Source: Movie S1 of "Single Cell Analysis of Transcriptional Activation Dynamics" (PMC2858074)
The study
The authors use live human U2OS-derived osteosarcoma cells (line 2-6-3) carrying about 200 copies of an inducible reporter transgene integrated at one place on chromosome 1. They switch the transgene on and follow fluorescently tagged regulatory factors to study the timing of gene activation in single cells.

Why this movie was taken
It follows the activator alone, as the reference for the other factors. Cells transiently express Cherry-tTA-ER (red): Cherry fused to the tet repressor-VP16 activator and the estrogen receptor hormone-binding domain. Without tamoxifen it is held in the cytoplasm; the transgene contains 96-copy repeats of its DNA binding element. There is no second marker for the transgene. Single red panel, spinning disk confocal, 100x objective, stacks of 6 planes 0.5 µm apart; whether frames are projections is not stated. Tamoxifen (1 µM) was added just after the first time point. One frame per minute for about 40 min is stated, but this file has 31 frames. No printed clock or scale bar.

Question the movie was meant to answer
Does the distribution of the activator in the cell change after tamoxifen, and if so where and when?

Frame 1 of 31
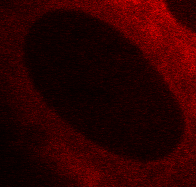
This U2OS-derived cell carries a silent array of about 200 transgene copies at one site on chromosome 1, and its activator is kept away from that array by the nuclear envelope. Cherry-tTA-ER joins a DNA-binding tet repressor and the VP16 activation domain to the estrogen receptor's hormone-binding domain. In other work, unliganded receptor domains of this kind are held by Hsp90 chaperone complexes. Tamoxifen binding is thought to rearrange that complex, so that the fusion is imported through nuclear pores and retained. Inside, the many tet operator repeats should concentrate it at a single locus, where VP16 can recruit the transcription machinery. The experiment asks when each step occurs.

Before tamoxifen, the activator is cytoplasmic: Cherry fills the cytoplasm around a large oval nucleus that is nearly empty of signal, with a sharp boundary at the envelope. The brighter cytoplasm along one flank of the nucleus probably reflects a thicker part of the cell rather than a specific binding site. No nuclear focus is visible, so the array has no detectable activator bound. With no second marker, its position in this nucleus can't be known yet, and a few bound molecules could go undetected against the faint nuclear background.

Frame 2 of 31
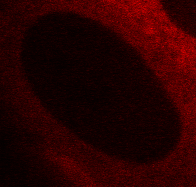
The activator is still held in the cytoplasm in this first frame after tamoxifen was added. Cherry-tTA-ER surrounds the nucleus much as before, the nuclear interior remains nearly empty, and no focus marks the transgene array. The whole cell has shifted slightly, envelope and cytoplasm together, so the changed signal along the nucleus's flank is displacement and not import.

A lag is expected at this stage. Tamoxifen must mix through the medium, cross the plasma membrane and occupy the receptor domain, and the fusion must then be released from its probable chaperone complex before nuclear pores can carry in enough of it to see. Roughly a minute, if the stated interval holds for this file, is apparently too short for that whole sequence. The frame can't say which step is limiting, and a small amount of import could still be hidden in the faint nuclear background.

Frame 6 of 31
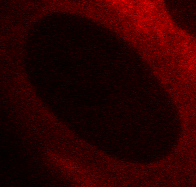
The activator remains locked out of the nucleus about five minutes after tamoxifen, if the stated one-minute interval applies. Cherry-tTA-ER still fills the cytoplasm up to the nuclear envelope, the nucleoplasm has not risen above its faint starting level, and the cytoplasmic pool shows no steady loss. The brighter patches beside the nucleus shift back and forth from frame to frame as the cell moves slightly, so they don't indicate transport.

The array itself makes this absence informative. Its many operator repeats should gather even modest numbers of imported, DNA-binding-competent molecules into one spot, yet no focus has appeared. Net import is therefore probably still very small, with drug entry, receptor occupancy or release from chaperones the likely delay. A weak focus could still be missed, particularly if these are single planes that don't include the array.

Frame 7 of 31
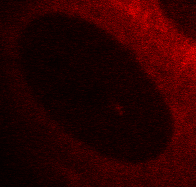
Activator is now visibly bound at what is probably the transgene array. A faint, slightly divided focus of Cherry-tTA-ER sits well inside the nucleus, where the previous frame showed nothing, about six minutes into the movie if the one-minute interval holds. The surrounding nucleoplasm is still nearly empty and most of the activator remains cytoplasmic, so little has been imported.

A focus without a general nuclear rise fits capture by the array. If each of about 200 copies carries 96 operators, the locus offers roughly 19,000 binding sites and could collect molecules about as fast as pores deliver them, leaving few free. The divided shape may reflect array chromatin spread over more than one patch, though the signal is close to the noise.

These need not be the first molecules to bind. The focus goes from undetectable to several times the detection limit in a single step, and in that step the nucleus shifts and the cytoplasm dims by about 15% on its thinner flank but not on its thicker one. The array could therefore have just moved into focus, already partly loaded. Persistence and brightening would support true loading. Transcription isn't reported here.

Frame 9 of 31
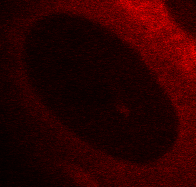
The activator is staying on what is very probably the transgene array. The Cherry-tTA-ER focus persists through all three frames and moves with the nucleus as the cell drifts, keeping its place relative to the envelope. That is what a chromosomal locus should do, and it makes noise or a freely diffusing aggregate less likely.

The focus hasn't clearly brightened, though. It looks compact in one frame and more drawn out in the next, which could be array chromatin shifting shape or tilting through the focal plane, but the signal is too weak to tell. Nor do the nucleoplasm or the large cytoplasmic pool show a change beyond frame-to-frame flicker.

Delivery through the pores is therefore probably still slow, with most operators presumably unfilled. Individual molecules may already be exchanging on and off the array, which a steady focus would not reveal. Without brightening, the earlier doubt remains: the array may have loaded somewhat before it came into view.

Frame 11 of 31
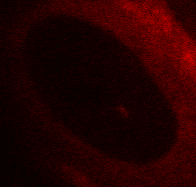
The array is holding its activator and may be starting to gain more. The Cherry-tTA-ER focus dipped no lower than flicker a minute ago and is now a little crisper, a short, slightly bent streak at the same place in the nucleus. The surrounding nucleoplasm is still nearly empty, so incoming molecules are probably being caught by free operators rather than building up as a free pool. The elongated outline recurs across these frames, which favours an extended or two-part array of chromatin over noise.

The cytoplasm beside the nucleus looks somewhat dimmer, but this isn't good evidence of export from that pool into the nucleus: the envelope edge has also softened, suggesting a small focal shift, and bleaching could contribute. The same shift could sharpen the focus, so about ten minutes in, real loading is plausible but not yet established.

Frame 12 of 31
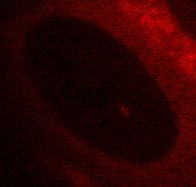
The array keeps its bound activator, and any gain over this minute is too small to separate from a general rise in signal. The Cherry-tTA-ER focus is about a fifth brighter at the same nuclear position, but the cytoplasm and the faint nuclear background have brightened by nearly as much, so a shift in focus or overall signal could lift all of them together. That shared rebound shows that most of the dimming a minute ago was neither transport into the nucleus nor lasting bleaching. Recovery is complete in the thick cytoplasm beside the nucleus but only partial on the thinner, opposite flank, which probably reflects a change in the cell's thickness or tilt at this plane. Some real loss there can't be excluded.

The nucleoplasm remains nearly empty about eleven minutes in, if the one-minute interval holds. Free activator inside the nucleus is therefore still scarce, and the supply through the pores probably limits loading more than the number of operators does. The cytoplasmic reservoir is so large that filling the array this far need not reduce it visibly. A focus that rises while the cytoplasm holds steady or falls would be the clearer sign of loading.

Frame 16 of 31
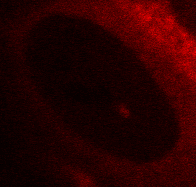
The array is probably still taking on activator, slowly. About fifteen minutes in, if the one-minute interval holds, the Cherry-tTA-ER focus has filled out from a thin streak into a broader, more even patch at the same nuclear position. The change shows mainly over the last two minutes, while the cytoplasm beside the nucleus stays level or dims slightly. This goes some way toward the test set earlier, a focus that gains without a matching cytoplasmic rise.

Wider coverage suggests that operators along more of the array are now occupied. VP16 can decondense similar arrays in other work, so some chromatin opening is possible, but a rounder outline could equally come from the array tilting or from a focal shift, since the nuclear edge is softer too.

The nucleoplasm has not risen detectably, so imported activator is still apparently captured by the array about as fast as it arrives, and most of the pool remains cytoplasmic.

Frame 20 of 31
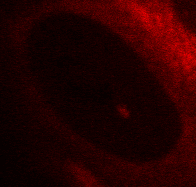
The array keeps its activator and at most gains a little more over these four minutes. The Cherry-tTA-ER focus stays at the same place in the nucleus and ends slightly stronger, by under a tenth, with a hint of two lobes. Its length is the same as at frame 16, while its width narrows and then recovers. The fuller patch I described at frame 16 therefore did not go on expanding, which weakens it as evidence for chromatin opening. Array movement or tilt through the focal plane could explain these changes.

About nineteen minutes in, if the one-minute interval holds, the nucleoplasm is still nearly empty and the large cytoplasmic pool has dimmed only slightly, along with the nuclear background. Most of the activator has therefore not accumulated in the nucleus despite tamoxifen. Slow release or import probably still limits supply, while the array retains enough of what enters to stand out. Molecules could be exchanging there without changing the total.

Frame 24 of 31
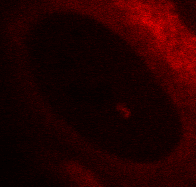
The array's activator load has levelled off to within what this movie can resolve, but the array itself has stretched out. The Cherry-tTA-ER focus holds the same total signal as four minutes ago, while its outline has become a bent strand, with a fainter upper part joined to a stronger lower lobe. The strand is about a sixth longer than in the preceding frames and no wider. It lengthened in one step between frames 21 and 22, and the bend recurs over the last three frames, so the array is probably a folded, extended stretch of chromatin with uneven density or operator occupancy.

Longer without more activator would fit partial unfolding of the array. VP16 opens operator arrays in other cells [PMC7490299], but a single step could equally be a strand swinging into the focal plane, and this view can't separate them.

About 23 minutes in, if the one-minute interval holds, the nucleoplasm remains nearly empty. Saturated operators would be expected to let free activator build up there if import continued, so a steady focus more likely reflects scarce supply, or arrival balanced by loss, than a full array. Bleaching could also hide slow gain.

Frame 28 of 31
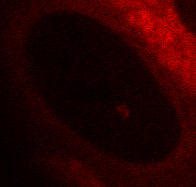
The array's visible activator holds steady until about 25 minutes, if the one-minute interval holds, and then drops. The Cherry-tTA-ER focus loses about 40% of its signal between frames 26 and 27 and regains more than half of the loss by frame 28, ending somewhat below its earlier level. The cytoplasm and nuclear background dip in the same frame but by much less.

So fast a fall with partial recovery is best explained by the array moving partly out of the focal plane. Bleaching would not recover, and bulk unbinding should release activator into the nucleoplasm, which does not brighten. Some true loss of bound activator remains possible.

The strand keeps its place and its longer length but changes outline, straightening midway and ending as a small hook. Its two ends are now closer in strength, so the uneven density I noted at frame 24 was not a stable feature of operator occupancy. Reversible bending fits a flexible chromatin array moving or rotating through the focal plane; the greater length could come from the same movement or from lasting unfolding. The large cytoplasmic pool ends about as bright as it began, so there is no sign of loading in this interval.

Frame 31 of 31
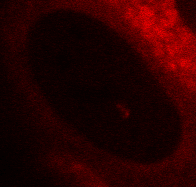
The array ends the movie still holding activator, but its visible signal hasn't returned to the level it held before the dip at frame 27. The Cherry-tTA-ER focus fluctuates over these three minutes and stays about a fifth below that plateau, although the thick cytoplasm beside the nucleus brightens slightly. A lasting change in the array's height in the focal plane would explain this, and the nuclear edge on that flank is softer too. Bleaching of slowly exchanging molecules or some net release could contribute.

The strand keeps its place, and its lower lobe is again clearly the stronger end. Because that imbalance faded and then returned, it more likely reflects flexible chromatin folding or tilting than a lasting difference in operator occupancy. The strand stays as long as it became at frame 22. That persistence allows for some array unfolding but doesn't prove it.

The nucleoplasm remains nearly empty about 30 minutes in, if the one-minute interval holds, and most activator is still cytoplasmic. Tamoxifen's visible effect is therefore local: activator appears at one nuclear site after about six minutes, allowing for an earlier arrival out of focus. Efficient capture of a small imported supply explains this best. Whether bound VP16 has started transcription can't be seen here.

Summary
The nuclear envelope separates Cherry-tTA-ER from about 200 transgene copies until tamoxifen binds its receptor domain. Release, probably from chaperones, then allows import, and the tet repressor domain can bind the array's many operators.

Before tamoxifen (frame 1), the activator fills the cytoplasm and the nucleus is nearly empty. Nothing detectable changes through frame 6. At frame 7, about 6 minutes if frames are one minute apart, a focus appears abruptly at one nuclear site and then persists, moving with the nucleus, as a chromosomal locus should. Its signal nearly doubles between frames 9 and 20 (about 8 to 19 minutes) while the cytoplasm doesn't brighten, so it is probably loading. It holds that level through frame 26, drops by about 40% at frame 27, partly recovers, and ends about a fifth below the plateau, most likely because the array shifted in the focal plane. The focus also lengthens by about a sixth in one step at frame 22 and stays longer while its outline keeps bending.

The nucleoplasm shows no clear rise beyond out-of-focus haze. The thick cytoplasm beside the nucleus keeps most of its signal; the thinner opposite flank dims by about a quarter to a third, largely when the cell or focus shifts, so drainage isn't shown. Scarce import with efficient capture by the array explains this best. Transcription is not reported.

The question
Yes. After tamoxifen, the activator gathers at one spot inside the nucleus, very probably the transgene array, while most of it stays cytoplasmic. Frames 1 to 6 show no focus, frame 7 shows its first appearance at about 6 minutes, frames 9 to 20 show it strengthening, and it persists to frame 31.

The movie answers "whether" clearly for this cell and "where" nearly so. There is no second marker here, but in three other cells from the same study the activator also gathers at one nuclear spot, where labelled GCN5, RNA polymerase II or the RNA reporter MS2 collects too. "When" is only partly answered: the first appearance coincides with a shift of the cell or focus, so earlier binding could have been missed, and the interval is assumed. Foci first seen at roughly 7 to 12 minutes in those other cells suggest that a lag of several minutes is real. This is one cell, without an untreated control.

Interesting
1. The activator marks the array without a clear free nuclear pool. The operators may capture molecules as fast as they arrive, or re-export may keep the free pool low. I'm fairly sure of the pattern in this cell, less of the cause; in one other cell of the study the nucleoplasm did brighten before and during focus formation, so the balance probably varies with import or expression. Doxycycline, which blocks tTA binding to DNA, should disperse the focus; blocking export would test the alternative.

2. The focus stops gaining after about 20 minutes although the cytoplasm still holds plenty of activator, and two other cells of the study level off after roughly 18 to 25 minutes. Limited release or import, or binding balanced by loss, seems likelier than saturation, but bleaching and focus leave me only moderately confident. Higher tamoxifen doses, calibrated full-volume imaging and photobleaching recovery at the array would distinguish these.

3. The focus becomes a longer, bent, two-lobed strand about 21 minutes in, without gaining activator, and then reshapes reversibly. Bound VP16 may have partly unfolded the array, as it does to other operator arrays [PMC7490299], or a flexible strand may simply have swung into the focal plane; confidence is low. An independent DNA marker for the array, imaged in three dimensions with and without VP16, would test this.

